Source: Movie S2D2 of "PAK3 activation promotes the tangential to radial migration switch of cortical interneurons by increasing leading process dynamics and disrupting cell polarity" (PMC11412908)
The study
The authors put mutant forms of mouse PAK3, locked kinase-active (ca) or kinase-dead (kd, K297L), into young interneurons from the embryonic mouse medial ganglionic eminence (MGE), and examine their shape, internal movements and migration.

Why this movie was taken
It is part of a comparison of non-muscle myosin 2B in live cells expressing mRFP alone, mRFP-PAK3-ca or mRFP-PAK3-kd. This is the mRFP-PAK3-kd case. An MGE explant from a myosin 2B-GFP mouse embryo was electroporated and cultured on a flat layer of wild-type dissociated cortical cells. Green is myosin 2B-GFP; red is mRFP-PAK3-kd, marking the electroporated cell; yellow is overlap. Green cells without red are presumably non-electroporated cells from the same explant (not stated). Single panel, spinning-disk microscope, one frame per minute; the printed clock runs from 00:00 to 01:48 (hours:minutes). No scale is given.

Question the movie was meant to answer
Where is myosin 2B in a cell expressing kinase-dead PAK3, and does its distribution change over time as the cell's body and processes move or change shape?

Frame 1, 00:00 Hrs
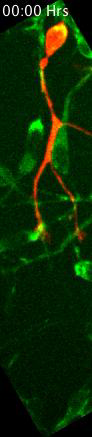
This is an MGE-derived interneuron, a cell that migrates by extending a branched leading process, choosing among its branches, and then moving its nucleus forward in jumps. In such cells, the centrosome and Golgi generally advance into a swelling ahead of the nucleus, while non-muscle myosin 2B, pulling on actin, helps squeeze or draw the nucleus after them; myosin at the rear also retracts the trailing edge. PAK kinases regulate actin and myosin, so kinase-dead PAK3, which probably also interferes with the endogenous kinase, tests whether this contractility is still placed and shifted normally.

At the start, the neuron is polarised, its ovoid soma at one end and a long leading process ahead of it. A small swelling sits in the process just in front of the soma, separated by a narrow neck, a shape consistent with preparation for nuclear movement. Further on, the process gives off a side branch, then forks into two branches ending in small growth cones. Myosin 2B-GFP overlaps the mRFP-PAK3-kd most at the soma's rear edge, along the process just beyond the swelling, and at one branch tip, although a bright mRFP-negative neighbour touching that tip may contribute. One frame cannot show whether the nucleus is moving.

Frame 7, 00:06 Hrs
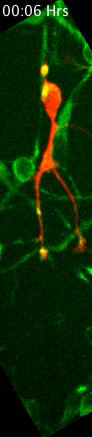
The neuron makes a nuclear jump, with myosin 2B gathered behind the nucleus. First the soma merges with the swelling ahead of it, the neck between them widening over about three minutes, while myosin 2B-GFP builds up into a cap at the rear edge. The cell body then elongates, its rear drawn to a myosin-rich point, and between 00:03 and 00:05 it shoots forward and rounds up. Actomyosin contraction at the rear probably pushes the nucleus through the narrow process, though pulling from the front may help. A thin tail is left behind; its beads, myosin-rich at the tip, shorten toward the soma, where myosin remains at the rear, as expected of contractile tail retraction.

Ahead, both growth cones persist and extend modestly, while the side branch dims and thins. Myosin 2B still flickers at the branch tip after the neighbour leaves, so some of it belongs to this cell. Kinase-dead PAK3 therefore does not block rear myosin recruitment or nuclear movement here.

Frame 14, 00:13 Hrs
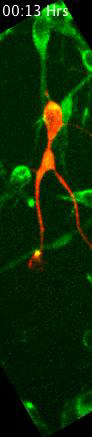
The neuron finishes its jump, then sets up the geometry for another. Within the first minute, the trailing bead disappears into the soma as the cell body advances again; movement then slows to a near stop, leaving only a thin tail thread. Myosin 2B-GFP spreads from one flank into a broad cap behind the nucleus, visible as a darker oval. The cap outlasts the fast movement, so myosin accumulation alone does not set the pace; contraction may be holding rear tension.

Ahead, the neck narrows again, separating the soma from a swelling at the fork. This probably collects organelles such as the centrosome, though none is labelled. The fork briefly sends out small protrusions. A fan-shaped sprout between the branches at 00:08 shrinks to a myosin 2B-rich bead at 00:09–00:10 and is gone by 00:11, so local contraction probably also helps withdraw failed protrusions.

One growth cone thins, then reopens into a fan with myosin 2B concentrated at its base rather than its edge, consistent with an actin-driven front. The other branch extends out of view, so neither branch has yet been chosen.

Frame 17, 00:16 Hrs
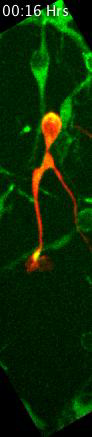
The neuron now begins to favour one branch. The swelling at the fork shifts into the branch ending in the fan-shaped growth cone: that branch's base thickens, most clearly by 00:16, as the fork itself narrows and the other branch becomes thinner and fainter. This probably moves cytoplasm and organelles into the future path of the nucleus, though the losing branch is still present and could recover.

Behind, the tail thread is gone by 00:15, and the soma resumes a slow advance, mostly between 00:14 and 00:16, shortening the neck. Myosin 2B-GFP stays capped at the rear and brightens there, with much less signal at the soma's front, consistent with contraction being rebuilt before another jump.

The chosen branch's growth cone opens a second lobe, while myosin 2B at its base stretches into a streak along the shaft. Nearby, an mRFP-negative neighbour advances its nucleus with more myosin 2B-GFP ahead of it than behind, so rear enrichment is not universal here.

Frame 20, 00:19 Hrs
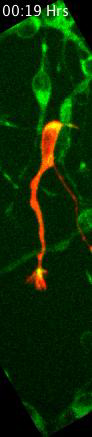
The neuron enters a second nuclear jump, again with myosin 2B-GFP massed behind the nucleus. The soma hardly moves until 00:17; the neck then opens, and by 00:19 the cell body is a long cylinder reaching the fork, so the nucleus is probably being squeezed into the channel. The rear cap tilts to one flank and draws into a point facing a fine mRFP-positive process. This is probably the original side branch: it left the leading process ahead of the soma at the start, and the advancing cell body has now overtaken it. It shortens toward the soma between 00:18 and 00:19, with myosin 2B along it, so the cell is probably withdrawing an unused branch by local contraction, although the neighbour hides part of the junction.

The favoured branch thickens further along its shaft as its growth cone advances, with myosin 2B breaking into patches at the cone's base. The rival branch remains but is thin.

The mRFP-negative neighbour behind also advances, keeping myosin ahead of its nucleus. A myosin-rich bead appears in its tail at 00:19, so myosin may also serve tail retraction there.

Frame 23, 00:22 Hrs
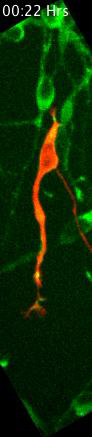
The neuron carries its nucleus forward while its rear stays anchored, so the second jump is so far slow and incomplete. The nucleus, a darker area, shifts to the front of the soma, which bulges at the fork without entering the favoured branch. The rear tip hardly moves beside the neighbours, and the cytoplasm behind the nucleus is drawn into a taper. Myosin 2B-GFP, a compact cap at 00:19–00:20, stretches along this taper and weakens; it may be pulling against an adhesion not yet released. A fainter strip of myosin lies along the soma's flank near the base of the rival branch. The overtaken side branch shortens almost to nothing, but by 00:22 a small mRFP-positive protrusion extends backward from the rear tip.

The growth cone advances and forks, leaving myosin 2B in a bead at its former base and in patches along the new stem. A fan-shaped sprout from the shaft appears at 00:21 and is gone a minute later. The rival branch persists.

The mRFP-negative neighbour behind hardly advances, its myosin still ahead of its nucleus and its tail continuous with the cells behind.

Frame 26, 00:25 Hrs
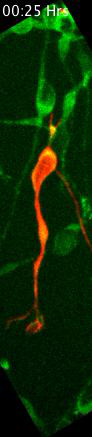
The neuron pulls its cell body away from its anchored rear, but leaves a trailing process attached. Between 00:22 and 00:23 the taper collapses to a thin thread, and by 00:24 the soma's rear is rounded. Myosin 2B-GFP separates into two pools. One is a bright bead at the former rear tip; the other lies along the soma's flank beside the rival branch at 00:23, then becomes a renewed cap behind the nucleus by 00:24, so the nucleus may have slid past it. Two fine mRFP-positive threads run from the bead toward the neighbours, supporting the idea of unreleased adhesions. The bead moves slightly somaward by 00:24, then stalls, so its myosin is probably pulling against them.

The nucleus advances little after this pull, but the front of the soma enters the favoured branch, leaving the thin rival branch attached to its flank. Ahead, a swelling moves down the favoured branch and the neck behind it narrows, probably preparing another nuclear step.

The growth cone advances, one lobe becoming slender and the other compact. Myosin 2B disperses from its former base, where a brief sprout is withdrawn.

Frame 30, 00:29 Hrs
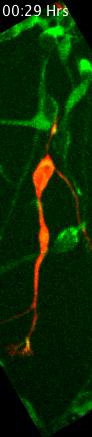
The neuron is in a pause between nuclear jumps: its front keeps advancing while the nucleus hardly moves. Myosin 2B-GFP brightens in the rear cap, strongest at 00:26–00:27, yet the soma advances only slightly, mainly from 00:27 to 00:28. The cap then fades as the rear becomes pointed. Rear accumulation thus does not by itself trigger a jump; tension is probably balanced by the trailing process behind and the rival branch, still attached where it draws the soma's flank into a corner.

The trailing process is not simply retracting. Its myosin-rich bead appears as two at 00:26, and the mRFP-positive tip extends backward alongside the neighbour before shortening by 00:29. The thread to the soma lengthens.

Ahead, the swelling stays separated from the nucleus by a long, narrow neck. The compact growth cone advances steadily and fans out again, leaving its slender lobe as a side branch. Myosin 2B reappears in its base and trailing part, ending as a streak at the base, so the dispersal I noted earlier was temporary.

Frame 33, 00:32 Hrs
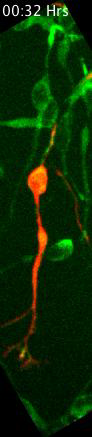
The rival branch slips off the soma's flank as the cell body creeps on. At 00:29 the branch still meets the flank; at 00:30–00:31 only a faint thread joins its blunt, thicker part to the soma's rear shoulder, near the root of the trailing process, and by 00:32 this thread is too dim to follow. The branch has probably been overtaken and left attached by a fine link rather than absorbed, though severing is possible. The soma loses its flank corner and rounds within a minute, supporting my idea that the branch was under tension.

This slackening does not trigger a jump: the nucleus creeps forward and the swelling stays ahead of a narrow neck. Myosin 2B-GFP peaks in the rear cap at 00:30, then weakens but persists. The trailing process remains extended, its myosin bead drawn into a streak toward the soma by 00:32.

The growth cone spreads and forks, with myosin 2B at the split. Beside the swelling, an mRFP-negative neighbour advances with myosin behind its nucleus, so rear enrichment also occurs without kinase-dead PAK3.

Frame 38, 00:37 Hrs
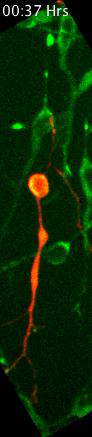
The neuron stalls between nuclear jumps, still tethered behind. The soma advances hardly at all, but twice changes from pointed at the rear (00:34, 00:36) to rounded (00:35, 00:37), as if tension on the trailing process rises and slackens. Myosin 2B-GFP gathers in the rear half each time, then by 00:37 leaves no clear rear cap. The soma's link to the trailing process becomes very dim at 00:37, so a thin thread may be all that remains.

The rival branch now meets the base of the trailing process behind the soma, most clearly at 00:35. It has become a side arm of the tail, still extended past the neighbours. Myosin 2B in the trailing process weakens along its shaft by 00:36, leaving mRFP-positive beads.

Ahead, the process thickens beyond the swelling, and the growth cone's lobes become two slender branches, reopening the choice of path. Myosin 2B shifts from their split into one lobe, then fades at the fork. The mRFP-negative neighbour beside the trailing process advances with myosin gathered behind its nucleus.

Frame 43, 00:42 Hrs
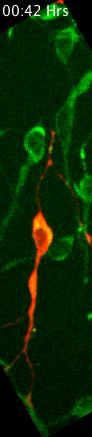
The neuron makes another nuclear jump, this time with myosin 2B gathering behind the nucleus before the fast movement. The round soma has only peripheral myosin 2B-GFP at 00:38. By 00:39 a rear cap appears as the front funnels into the neck, and by 00:41 the cap is compact behind the darker, elongated nucleus. Within the next minute the cell body shoots into the swelling ahead and widens, while the myosin loosens around the nucleus's rear and flank. Rear contraction probably drives the nucleus through, with the opened neck lowering resistance.

The trailing process stays attached: its link to the soma is clear again by 00:39 and then stretches into a long thread, so the nucleus can jump without detachment. The rival branch, joined to this tail, dims and thins by 00:42.

Ahead, a second thickening now precedes the soma, and both slender branches persist. The mRFP-negative neighbour draws in its myosin-rich tail bead by 00:40, forms a bright rear cap, then advances, a similar sequence without kinase-dead PAK3.

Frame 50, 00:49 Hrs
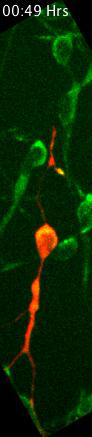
The neuron finally gives up its rival branch while the nucleus pauses between jumps. The branch's far end lets go near the neighbours by 00:47, then recoils toward its junction with the trailing process behind the soma, fastest from 00:47 to 00:49, leaving a short stub. Myosin 2B-GFP concentrates in a bead that travels with the mRFP-positive tip, so it belongs to this cell. Local actomyosin contraction, with release of elastic tension, probably drives the retraction, which survives kinase-dead PAK3.

The soma barely advances, rounding as the neck ahead narrows again, still tethered by the thread. Its rear myosin cap strengthens at 00:44, weakens, then broadens by 00:48–00:49 without a jump, again showing that accumulation alone is not enough. Ahead, two swellings form in the process and the shaft to the fork thickens, while both terminal branches persist. The mRFP-negative neighbour beside the trailing process advances modestly as its rear cap intensifies.

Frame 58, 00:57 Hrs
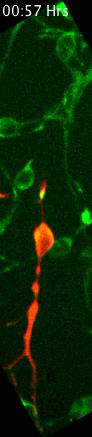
The neuron retracts its tail while its nucleus waits. The rival branch's stub folds into the trailing process by 00:50, bringing its myosin 2B bead to their junction. Between 00:50 and 00:52 the backward extension collapses and the tail shortens sharply, ending in one myosin-rich tip. Release of the rear adhesions and local contraction probably drive this. The thread and its root thicken with mRFP at 00:52, then thin, as if displaced cytoplasm drained into the soma. The tail then stalls but stays attached.

The soma does not advance despite losing this anchor, so rear attachment was not the only restraint. Its myosin 2B-GFP remains rear-biased without a compact cap, and the neck ahead is narrow and beaded, with a new bead by 00:56. The swelling nearest the fork enlarges; a sprout beyond the fork lasts only about a minute.

The mRFP-negative neighbour beside the tail jumps at 00:50–00:52: its rear cap sharpens to a point, then loosens as the soma rounds, leaving a myosin-rich bead behind. This resembles the kinase-dead cell's own jumps.

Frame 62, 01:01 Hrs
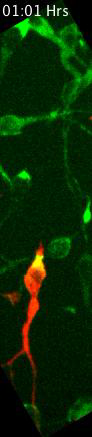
The neuron ends its long pause with another nuclear jump, after its tail lets go. At 00:58 the tail's myosin-rich tip is joined by a fine thread to another mRFP-positive process, probably from a second electroporated cell. By 00:59 this link has broken, and the tail collapses toward the soma, its remaining tip bead without obvious myosin 2B-GFP. Myosin then gathers on the rear flank of the soma, spreads into a compact cap behind the darker nucleus at 01:00, and becomes a bright cone by 01:01. It may be swept in with the tail or newly recruited; flank signal had already risen at 00:58.

Ahead, the neck thickens and its beads merge into one swelling; the soma elongates toward it, then moves into it between 01:00 and 01:01, the fastest phase. Rear contraction, an opening neck and tail release probably act together, although the 00:42 jump needed no release. Both terminal branches persist without clear myosin enrichment, so contractility is again rear-focused despite kinase-dead PAK3.

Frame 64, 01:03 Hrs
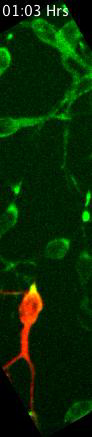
The neuron completes its nuclear jump in one fast step, then brakes. Between 01:01 and 01:02 the darker nucleus and its rear myosin 2B cap surge forward, and the soma takes in the swelling ahead, leaving no neck. By 01:03 the nucleus has barely moved further and the soma rounds into a teardrop over a thick shaft leading to the fork.

The mRFP-positive stub behind the cap shortens, then disappears, leaving myosin 2B-GFP at the very tip. The cap shrinks to a small cone while weaker signal appears along the rear flanks, so myosin is probably partly dispersing along the cortex while the rest stays at the rear. Kinase-dead PAK3 thus leaves this assembly and redistribution cycle possible. Both terminal branches persist; myosin signal at one tip may belong to an mRFP-negative neighbour touching it.

The other mRFP-positive process, its fan-shaped end now narrowed, reaches the soma's flank without visibly deforming it. Behind, another mRFP-negative cell advances with myosin behind its nucleus and leaves a bright tail bead.

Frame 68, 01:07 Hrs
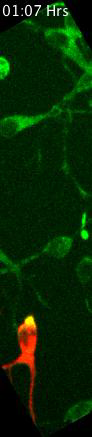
The neuron takes another nuclear jump, but this time myosin 2B briefly gathers ahead of the nucleus. By 01:04 the rear cone is drawn out into a new thin tail with a myosin-rich bead. The tail shortens, and by 01:06 is mRFP-positive without clear myosin. Meanwhile the soma barely advances, its neck narrows and cytoplasm swells the fork.

Myosin 2B-GFP shifts from the rear flank at 01:04–01:05 to the soma's front edge beside the neck at 01:06. Within the next minute the cell body shoots into the swelling, and a bright rear cap appears about where the front myosin had been. The nucleus may have squeezed past a contractile collar left behind it, though rapid disassembly and rear recruitment would look the same. Kinase-dead PAK3 therefore leaves myosin free to relocate quickly.

Both terminal branches persist, thickening near the fork; the tip's myosin signal leaves with the neighbour.

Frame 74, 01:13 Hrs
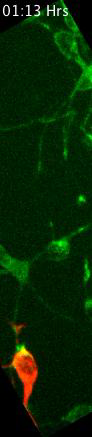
The neuron retracts its tail, then makes a nuclear jump that takes its soma past the fork into one terminal branch. By 01:08 the rear cap has dispersed: the soma rounds, with weak myosin 2B-GFP around its periphery, and a thin tail trails behind. Its tip bead is myosin-rich at 01:09 and is drawn into the soma by 01:10, probably by local contraction.

The soma then advances little while myosin moves: a patch over the nucleus at 01:10 is gone at 01:11, and at 01:12, when mRFP is not recorded, myosin lies at the rear tip, along one flank and at the side branch's base. Within the next minute the soma surges forward, with a rear cap behind the nucleus. The other branch is left thin on its flank, so the nucleus has effectively chosen between them. The losing branch still runs to the edge of the recorded area, so whether its tip is retracting cannot be seen.

The other mRFP-positive process now touches the rear, and some myosin there may belong to an mRFP-negative neighbour's process. Another neighbour shifts its myosin patch around its soma, from the side of its leading process to the opposite side, without advancing.

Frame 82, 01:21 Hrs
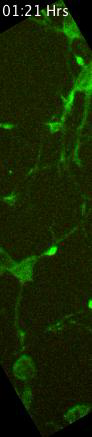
The neuron brakes after its jump and settles into a pause, while myosin 2B shifts from the rear toward the base of the losing side branch. The soma scarcely advances and rounds by 01:16; the thick shaft ahead then pinches into a narrow neck by 01:20, leaving a separate swelling, the geometry seen before earlier jumps.

By 01:14 the rear cap has weakened and myosin 2B-GFP lies along one flank, staying near the side branch's base until about 01:18 and largely gone by 01:20. The branch dims but stays attached to the flank and reaches out of view, so this myosin does not withdraw it within these minutes; it may instead hold tension where the branch joins. By 01:21 weak myosin surrounds the nucleus without a cap; the missing mRFP then, as at 01:14, is a recording gap. A myosin-rich patch near the rear moves away from the soma after 01:14, so some signal there probably belonged to a neighbour.

An mRFP-negative neighbour concentrates myosin at its rear and advances until its soma overlaps another cell at 01:18; a bright myosin-rich piece remains in its trailing process.

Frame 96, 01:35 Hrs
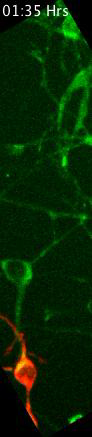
The neuron ends a pause of about 20 minutes, begun at about 01:14, by rebuilding the arrangement seen before its earlier jumps. From 01:23 to 01:30 its soma hardly moves, held behind a narrow neck and a separate swelling, with myosin 2B-GFP weak and without a compact cap. By 01:33 the nucleus shows as a darker oval and myosin rises at the rear tip. By 01:35 myosin forms a bright cap on the rear flank as the soma's front funnels into the neck. The swelling narrows as the process ahead elongates, so its contents have probably moved forward. Contraction seems to be loading, but no jump is visible yet. Kinase-dead PAK3 therefore still allows rear recruitment after a long quiet phase.

The losing side branch survives the pause: it brightens with mRFP and thickens beside the soma's flank from about 01:25, without clear myosin enrichment.

Another mRFP-positive growth cone reaches the soma's rear and sends branches along its flanks; its overlap hides the exact rear boundary. The mRFP-negative neighbour's myosin-rich bead crosses the soma behind and leaves by 01:30, probably the retracting tail of the cell that passed over it.

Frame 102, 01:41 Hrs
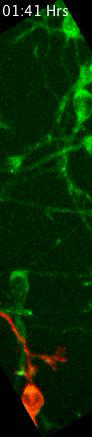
The neuron releases its loaded contraction as another nuclear jump. By 01:36 myosin 2B-GFP has condensed from the rear flank into a bright cap behind the nucleus, which elongates toward a widened leading process. Between 01:36 and 01:37 the nucleus surges forward, while the myosin stays at the rear tip, now separated from it by a taper of cytoplasm. Rear contraction probably drives cytoplasm and nucleus into the opened channel, although forward pulling is also possible.

By 01:38 the rear myosin has largely dispersed and the soma has almost stopped. The broad taper then thins to a faint tail while the soma rounds, with only weak rear-biased myosin. Kinase-dead PAK3 thus permits this whole assembly and disassembly cycle within minutes.

The jump also drags the losing side branch to the cell's rear. At 01:37 the branch fills with myosin 2B; from 01:38 a bead carrying both mRFP and myosin moves inward to the tail. The branch is therefore being retracted with a myosin-rich tip, as the first rival branch was, although an mRFP-negative neighbour's leading process lies close by. That neighbour gathers a rear myosin cap as its soma narrows and its leading process thickens. The other mRFP-positive process spreads a branch into a fan.

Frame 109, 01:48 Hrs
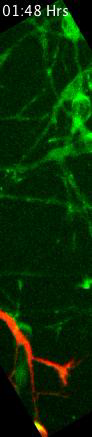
The neuron retracts its tail, then makes a final nuclear jump that carries it to the limit of the recorded area. At 01:42 the myosin-rich remnant of the lost side branch reaches the tail. By 01:43 myosin 2B-GFP is strongly concentrated in a rear cone and in a bead on the short, mRFP-tipped tail, probably that same remnant, and the bead is drawn into the soma by 01:44. The soma advances modestly during this contraction, and by 01:46 the cone has weakened. Myosin then brightens on one rear flank at 01:47, and within the next minute the soma surges forward with a compact rear cap. Rear contraction probably drives both tail retraction and nuclear movement.

The other mRFP-positive cell thickens its process and fans out a growth cone; its fine branch still reaches the departing soma.

The mRFP-negative neighbour tightens its rear cap by 01:44, then jumps by 01:46, leaving a myosin-rich tail bead. Kinase-dead PAK3 thus leaves myosin 2B cycling intact in this cell, though one cell cannot exclude changes in timing or frequency.

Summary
This migrating interneuron alternates between extending and selecting branches, swelling the process ahead of its soma, and moving its nucleus forward in jumps. Myosin 2B probably powers the rear contraction, while adhesions and the narrow neck resist it. The cell jumped at about 00:03–00:05, then made a slow, tethered advance with its rear anchored (00:17–00:24). Faster jumps followed at 00:41–00:42, 01:00–01:02, 01:06–01:07, 01:12–01:13, 01:36–01:37 and 01:47–01:48, with a pause of about 20 minutes before 01:35. Before most of them, a swelling formed ahead, the neck opened, and myosin 2B gathered behind the nucleus; afterwards the cap usually loosened or dispersed as the soma rounded. Losing branches followed one pattern: the soma passed them and they were later withdrawn. An early side branch shortened at 00:18–00:22. The first fork's rival slid onto the tail and retracted at 00:47–00:50, and the second fork's rival, passed at 01:13, retracted only at 01:37–01:43; both of these ended in myosin-rich beads. Tails also retracted with such beads, notably at 00:50–00:52 and 01:08–01:10. The cell expressing kinase-dead PAK3 thus kept polarity, branch selection and repeated nuclear movement.

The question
Myosin 2B was mainly at the rear of the soma, with transient pools in trailing-process beads, the growth-cone base and withdrawing branches. Its distribution was dynamic: it condensed into a cap around nuclear jumps (00:41, 01:01, 01:36, 01:48) and weakened or spread during pauses (00:37, 01:08, 01:21–01:30). It accompanied tail and branch retraction (00:47–00:49, 01:37–01:43) and briefly lay ahead of the nucleus (01:06). The movie answers clearly for this cell. It answers only partly for kinase-dead PAK3, because it has one main cell, no mRFP-alone or kinase-active comparison, and neighbours whose myosin sometimes overlaps. mRFP-negative neighbours showed similar rear caps. In the same paper's movie of an mRFP-alone cell, myosin 2B also forms a rear cap around nuclear advance and then a bright tail bead, so nothing here is clearly abnormal.

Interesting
1. A rear myosin cap did not always trigger a jump (00:26–00:29, 00:44–00:49). Nuclear movement may also require an open neck or a repositioned centrosome. The mismatch is fairly certain, the cause is not. Labelling centrosome and nucleus, measuring neck width, and locally photoactivating RhoA at the rear would test this.

2. Myosin 2B lay ahead of the nucleus at 01:06, then behind it at 01:07, near the same place. A weaker parallel is flank myosin at 00:23 that became a rear cap at 00:24. The nucleus may pass through a contractile collar, or myosin may disassemble and be recruited again. This rests mainly on one event, so confidence is low. Imaging every few seconds with photoconvertible myosin 2B would distinguish them.

3. mRFP-positive processes, probably from a second electroporated cell, repeatedly met this neuron's rear: its tail at 00:58, its flank at 01:03, and its rear from 01:13, where a growth cone branched along the flanks by 01:35. The other cell could be following by contact guidance or simply sharing a route. Contact is fairly certain, function unknown. Laser-ablating the leader, or blocking candidate adhesion molecules, and tracking the follower would test this.

